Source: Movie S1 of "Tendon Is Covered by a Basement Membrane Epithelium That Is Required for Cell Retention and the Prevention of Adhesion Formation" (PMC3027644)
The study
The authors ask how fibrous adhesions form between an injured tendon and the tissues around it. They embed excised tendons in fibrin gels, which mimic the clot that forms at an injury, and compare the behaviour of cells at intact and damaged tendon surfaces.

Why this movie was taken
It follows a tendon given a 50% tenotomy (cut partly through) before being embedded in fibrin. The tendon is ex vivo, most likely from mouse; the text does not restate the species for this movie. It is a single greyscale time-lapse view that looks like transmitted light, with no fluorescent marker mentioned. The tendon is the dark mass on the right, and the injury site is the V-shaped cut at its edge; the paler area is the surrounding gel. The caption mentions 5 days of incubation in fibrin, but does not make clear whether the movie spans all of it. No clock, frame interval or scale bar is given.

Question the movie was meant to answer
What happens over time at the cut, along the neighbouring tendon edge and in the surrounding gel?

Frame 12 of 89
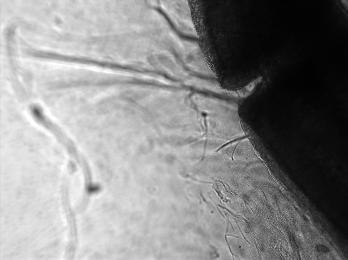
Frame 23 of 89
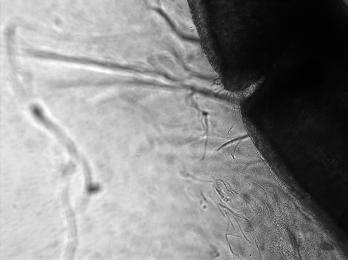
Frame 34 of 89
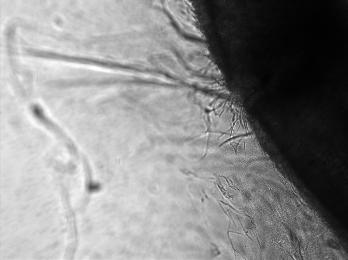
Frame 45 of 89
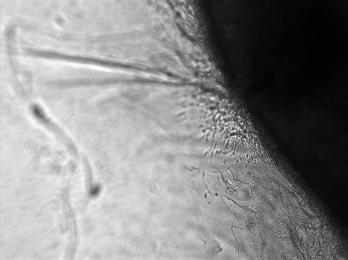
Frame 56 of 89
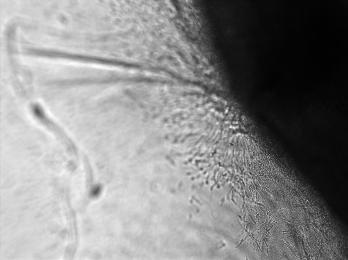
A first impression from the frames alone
The intact-looking surface starts a second, separate outgrowth soon after the cut. Seen: the cut fringes first (about 13-23). Around 31-36 a distant patch of the uncut edge sprouts many processes while the stretch between stays nearly bare, and the two then merge by about 45. Established: in other wounds, diffusible signals and altered mechanical load can activate cells away from the lesion. Inference: release is unlikely to be simple spread from the breach. A delayed signal from the wound, loss of tendon tension, hidden surface damage or the fibrin itself could each activate remote epitenon. Cells entering from beyond the field remain possible.

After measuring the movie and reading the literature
Cells also emerge beside the tendon cut
In the one movie of a partly cut mouse tendon in clot-like gel, cells fringe the cut first and a second cluster then appears further along the edge at the border of the picture, but the movie cannot show whether those cells left intact surface, a small hidden tear, or tissue just out of view.

First, what could not be tested. This is one patch on one tendon in one movie. There is no uncut control, no marker, no clock and no view past the border, and my flow test of where the cells came from failed its own control. Cause and cell source are therefore open.

What is seen is that cells do not come out at one place only. Fine processes fringe the lips of the cut by about frames 18-23. Around frames 31-35 a second group appears on the edge near the top of the picture, 61-90 pixels from the upper lip, where motion rises from about 1 to 11 units. A narrow stretch between, rows 44-62, is quieter and fills by frames 45-50. In 108 of 108 analysis settings the patch starts before that gap, and in 99 of 108 the gap is the quieter at frame 35. Stage drift, focus and distant gel are steady.

Several measurements narrow the first reader's account. The cut's lead is plain by eye but short in the motion measure: earlier than the patch in 38 of 54 settings, tied in 8, later in 8. The bare stretch is not silent: single processes appear at frames 29-32, and its part nearest the notch is as early as the patch in 16 of 54 motion settings. The patch is cut off by the frame, small round bodies lie there from frame 24, and its first streaks run nearly along the edge. Cells may have arrived from outside the view.

Simple spread along the visible surface fits badly. So does a signal graded only by distance, since the lower flank at matched distance is later in 107 of 108 settings, though that flank lies behind a textured sheet. I favour local weak spots in a handled surface (about 40%). The paper shows that damaged surface releases cells, and its untreated tendon has a clean edge on one side and cells beyond the other. No breach is visible here, however, and the strand joined to the edge does not start earlier than the patch.

The paper reports only exit at the injury site in this movie and none from the shaft. The nearest paper opened shows paratenon responding far from a patellar tendon defect in living mice, with local responses to sham incisions. What remains new is small: a live view, in one explant, of a second focus separated from the cut by a late-filling gap. Remote waking of intact surface is possible but unlikely (about 11%). Uncut tendons, a wider view and laminin staining would decide.

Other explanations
1. Entry from beyond the top border, another depth, or along the strand (about 33%). For: patch cut off by the frame, weak and threshold-dependent top-first onset, round bodies beforehand, streaks near-parallel to the edge. Against: block matching of the patch gives 0-1 px per frame with no steady downward movement in frames 31-42, but static background may dominate it and it had no positive control. Optical flow is void: an imposed 1.5 px shift was read as -1.2, 1.45 and 2.37.
2. Intact epitenon activated at a distance by a wound signal or lost tension (about 11%). For: the patch follows the first fringes at the cut; paratenon far from a patellar tendon defect responds in vivo. Against: the lip's lead is short or tied in some settings, the matched lower flank is late, intactness is undemonstrated, no uncut control.
3. Wound-independent activation of surface cells by fibrin, serum or unloading, without a breach (about 12%). For: serum and fibrin bathe all surfaces, near-simultaneous starts, cells beyond one edge of the untreated tendon. Against: the paper states no exit from the shaft after 5 days; release is patchy.
4. Simple spread along the visible surface from the notch (about 3%). Gap later than patch in 108 of 108 settings. Spread hidden under or behind the tendon is not excluded.
5. Focus, drift or tissue-edge movement as the whole cause (under 1%), although the rim and notch do change shape in frames 12-36.

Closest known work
NEAREST, opened at passages: PMC3608582. After a mouse patellar tendon defect, thickened paratenon develops 'far away from the injury site' on the retinaculum between days 3 and 7 and its cells move toward the defect; sham response stays at the retinacular incisions. Same: peritendinous response away from a lesion, and a local response to small surgical damage. Left as new: only that, in one fibrin explant seen live, a second focus is separated from the cut by a gap that fills later.
PMC3027644 (source, opened): same preparation; exit at cut ends and from trypsin-damaged shaft. Differs: only the cut is described for this movie.
PMC11468160 (opened at passages): tenocytes migrate out of mouse tail tendon core explants into hydrogel. The passages read do not map onset against distance from a cut.
PMC8472220 (abstract only): interfascicular CD146 cells recruited after needle injury in rat Achilles. Differs: another cell niche, in vivo.

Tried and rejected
Texture change against frames 1-10: rejected, tissue-edge movement gave false onsets near frame 10. First motion map failed on missing edge values, rerun. Optical flow for cell origin: withdrawn, it failed an imposed-shift control. Block matching showed no inflow but had no control of its own, so it is weak. Streak angles for the middle stretch disagreed with what is visible and were not used. A clear top-first order and the strand foot as origin were tested and not established. Symmetric spread and distance-only timing fit badly, with an optically imperfect comparison flank. Eight literature searches, limited to titles and abstracts of open papers, found no second outgrowth separated from a partial tenotomy in fibrin.

